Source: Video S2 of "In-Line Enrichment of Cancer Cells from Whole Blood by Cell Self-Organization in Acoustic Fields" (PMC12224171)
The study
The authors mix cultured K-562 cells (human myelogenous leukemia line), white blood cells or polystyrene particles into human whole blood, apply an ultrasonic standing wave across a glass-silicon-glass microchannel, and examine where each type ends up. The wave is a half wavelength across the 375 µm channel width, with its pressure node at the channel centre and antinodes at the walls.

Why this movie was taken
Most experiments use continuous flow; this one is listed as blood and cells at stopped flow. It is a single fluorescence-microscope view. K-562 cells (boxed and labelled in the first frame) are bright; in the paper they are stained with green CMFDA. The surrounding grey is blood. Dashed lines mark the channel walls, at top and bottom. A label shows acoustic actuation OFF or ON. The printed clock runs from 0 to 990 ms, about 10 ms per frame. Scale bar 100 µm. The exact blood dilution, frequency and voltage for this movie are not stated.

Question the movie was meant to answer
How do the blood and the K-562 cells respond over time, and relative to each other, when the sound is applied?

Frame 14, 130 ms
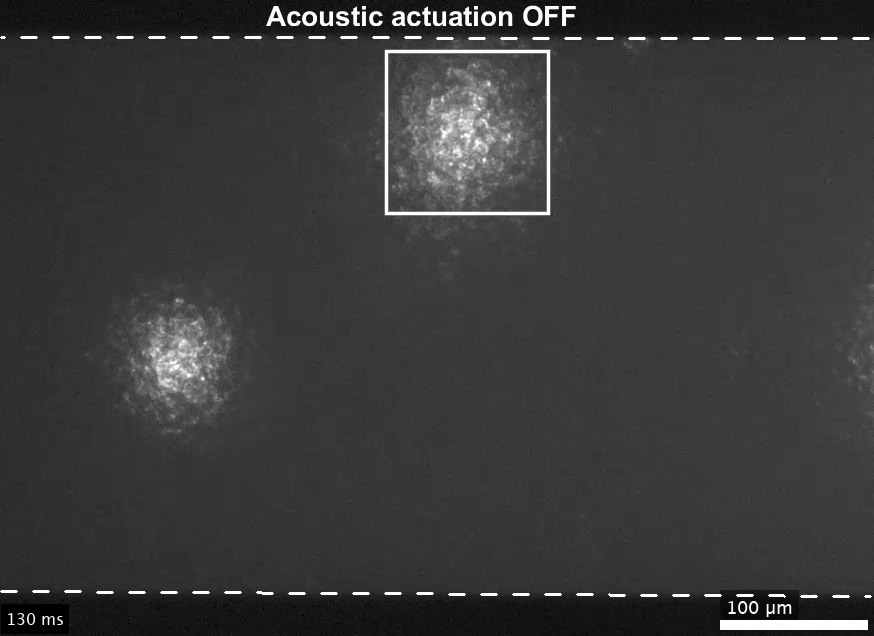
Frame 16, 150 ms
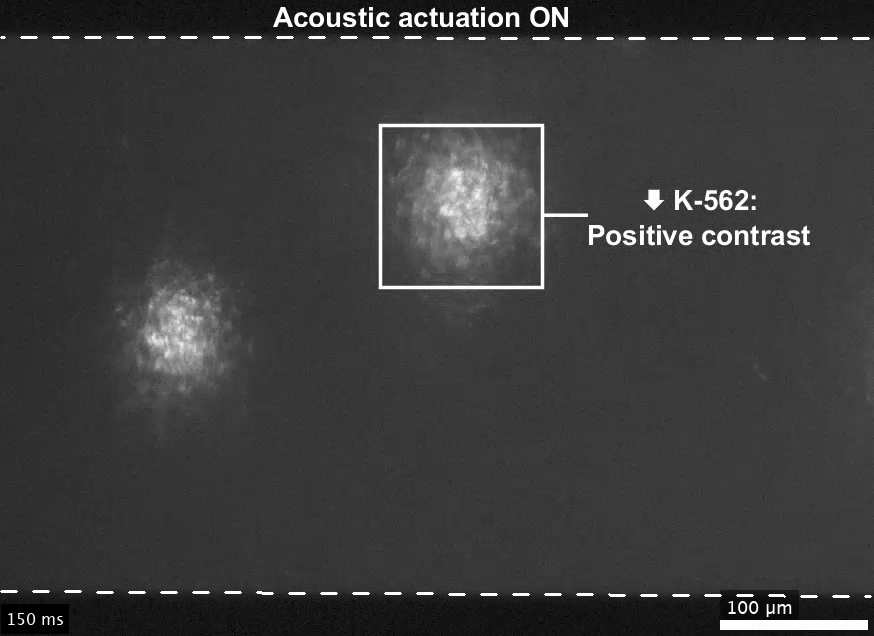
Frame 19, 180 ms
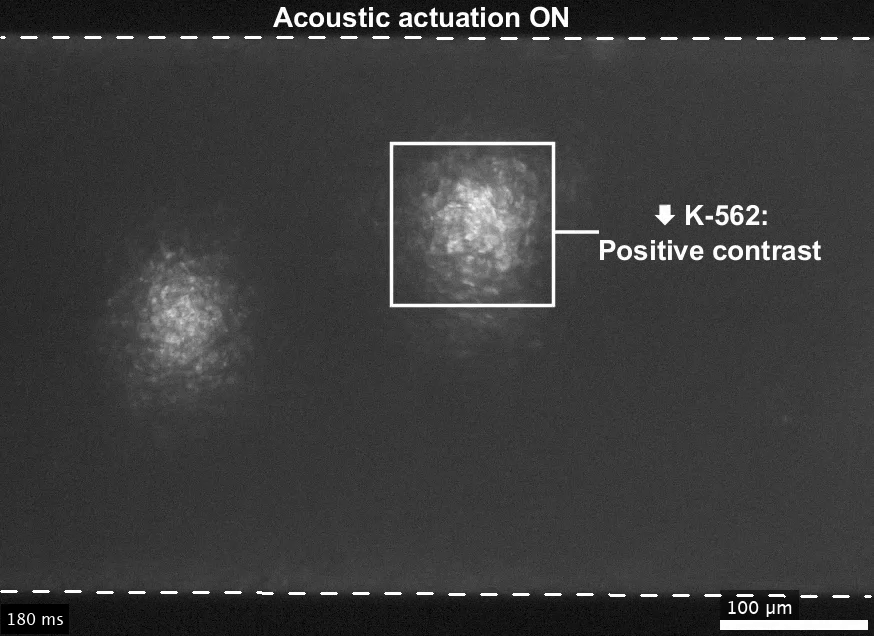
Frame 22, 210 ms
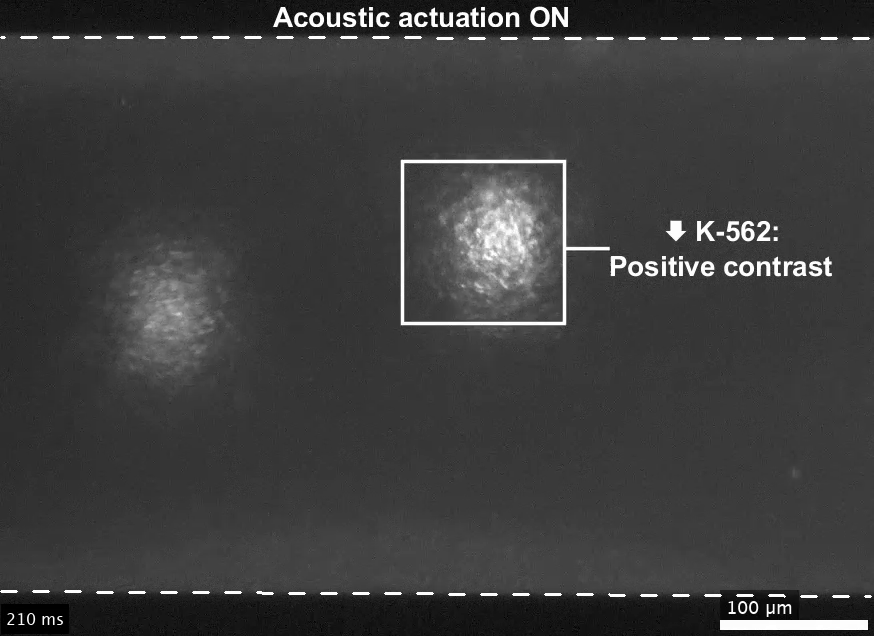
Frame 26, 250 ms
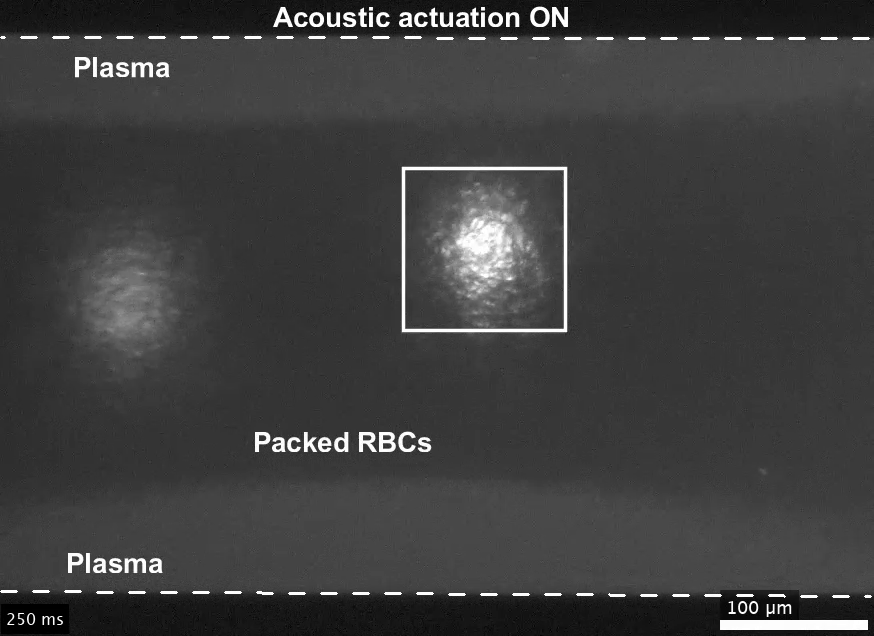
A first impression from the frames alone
Fast inward motion ends within about one frame, before any plasma layer is visible. Seen: after onset the boxed cell takes two steps of about 25 µm per 10 ms (about 2.5 mm/s). The step from frame 16 to 17 is only about 4 µm, and it then holds near 0.4 mm/s until about 220 ms. The K-562 cell near the midline also seems to stop advancing around frame 17. Known: in an ideal half-wave field the force at the boxed cell's position should still be most of its maximum, so position alone does not explain the drop. Inference: gradual crowding should slow the cell gradually, and should act differently on cells in different places. A near-step shared by two cells suggests a change in the whole field or suspension, such as a start-up flow that ends, resonance detuning as the blood rearranges, or a sudden network of touching red cells. The boxes follow the authors' tracking, so the exact step sizes are approximate.

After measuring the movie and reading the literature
One cell brakes early; its neighbour does not
In one movie, after sound is switched on in blood, one cancer cell rushes inward for about 20 milliseconds and then loses most of that motion, while the only other trackable cancer cell eases on to the channel centre and the red cells keep clearing from the walls.

This rests on two cells, one sound onset and one movie. Cell depth, drive signal and a repeat are unavailable, so the cause of the braking is untested.

When sound is switched on in blood carrying K-562 leukaemia cells, the boxed cell (A) darts inward and then brakes. The first reader took this as a near-step shared by a second cell (B), implying that the whole field or suspension changed. I tracked both with the overlay boxes masked and gamma undone, and tested the tracker with synthetic shifts and several settings.

The fast phase is real: 23.9 and 20.1 µm in two frames. The braking is real but spread over two to three frames (7.9, then 2.3 µm). It is partly a turn, since A starts to move along the channel as its inward motion fails.

The shared stop is wrong. B glides to the midline as a smooth exponential. After correcting for position in an ideal half wave, A keeps 21-27% of its early rate wherever the node is placed; B keeps 59% to more than 100%, and 89-106% for a node at its own asymptote or the midline. Had B shared A's braking it would lie 8-9 µm short of where it is. Red cells clear from the walls at a rate that dips once at frame 17 and then climbs, and a bright speck is carried outward throughout. A field-wide loss, or instant jamming everywhere, large enough to explain A does not fit. A smaller common slowing is not excluded: red-cell texture is blurred only in the first frames near both cells. Nor is wall clearing absent; it is measurable from frame 15-16, though no sharp plasma layer is visible.

What stops A is inference. Texture near B moves opposite to B, clearly above chance, so counter-flow exists at some depth; the texture match beside A is partly within chance. Rearranging blood may take over A's motion, or A may lose positive contrast locally, the authors' mechanism acting early. Two cells cannot separate these from depth or distance to the node.

The paper states the qualitative sequence and concedes that its model misses the transient; none of Figures 1-5 or the graphical abstract shows the stopped-flow experiment. The nearest work, PMC7615610, describes fast relocation with cells following their fluid and discards that interval. So this is a new case of a known kind, seen once. The next test is many cells at known depth, at 1000 frames per second, with the drive logged.

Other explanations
(1) Field-wide drop (detuning, drive sag) as the main cause: about 5%. For: resonance shifts in layered fluids are reported (PMC7615610); wall-clearing rate dips once, 4.3 to 2.7, at 16->17; B's rate falls up to about 40% if the node lies near 165 µm. Against: A keeps only 0.21-0.27 whatever the node, B keeps at least 0.56; wall clearing then accelerates.

(2) Start-up flow of the suspension that ends: as a whole-suspension stop shared by both cells about 10%; as a component in some layers it is likely and overlaps the best explanation. For: texture blur near both cells confined to about frames 15-16. Against: B misses the shared-braking prediction by 8-9 µm and the speck keeps moving.

(3) Sudden touching network of red cells everywhere: about 5%. Against: B, the speck and wall clearing all continue.

(4) Local crowding or loss of positive contrast at A (the authors' mechanism, acting early): about 30%, may act together with flow. For: A reverses from about frame 28. Against: in an ideal field red cells concentrate fastest near the node, where B is; depth differences could undo this argument.

(5) Tracking artefact: below 5% for the drop; the scattering halo may still bias positions by several µm.

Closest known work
Nearest: PMC7615610 (opened, passages), Lund stop-flow study with K-562 and neutrophils in iodixanol gradients. Same: on sound actuation the fluid quickly relocates and cells follow it before contrast-governed motion; resonance can shift. Different: iodixanol, not near-undiluted blood; relocation under 1 s, first 2 s discarded. Left as new: a frame-by-frame record of one cell braking within 20-30 ms in 90% blood while another does not.

PMC12224171 (source, read): inward then outward motion of K-562, attributed to contrast change; no speeds.

PMC7463700 (opened, passages): plasmapheresis against hematocrit to 22.5%, tan-law trajectory; effects over about 10 s in the passages read.

PMC11021555 (opened, passages): whole blood rearranges by acoustic impedance; no onset kinetics in the passages read.

PMC13028610 (search listing only): simulated relocation of inhomogeneous fluids.

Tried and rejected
The third K-562 cell at the right edge is cut off and fades. Texture displacement for 14->15 and 15->16 failed; a null test later showed that the matches at A are partly within chance. A first autocorrelation was compressed by its filter and was redone with synthetic-blur calibration. The speck search was first swamped by label text and repeated below the text. A single exponential fitted to A leaves systematic residuals of about 2-2.6 µm. Per-band depletion in columns 520-620 is contaminated by labels and was left out. The first version of this report said that B keeps a constant rate; the node scan showed that this depends on where the node is, so the claim is narrowed to B not sharing A's drop.

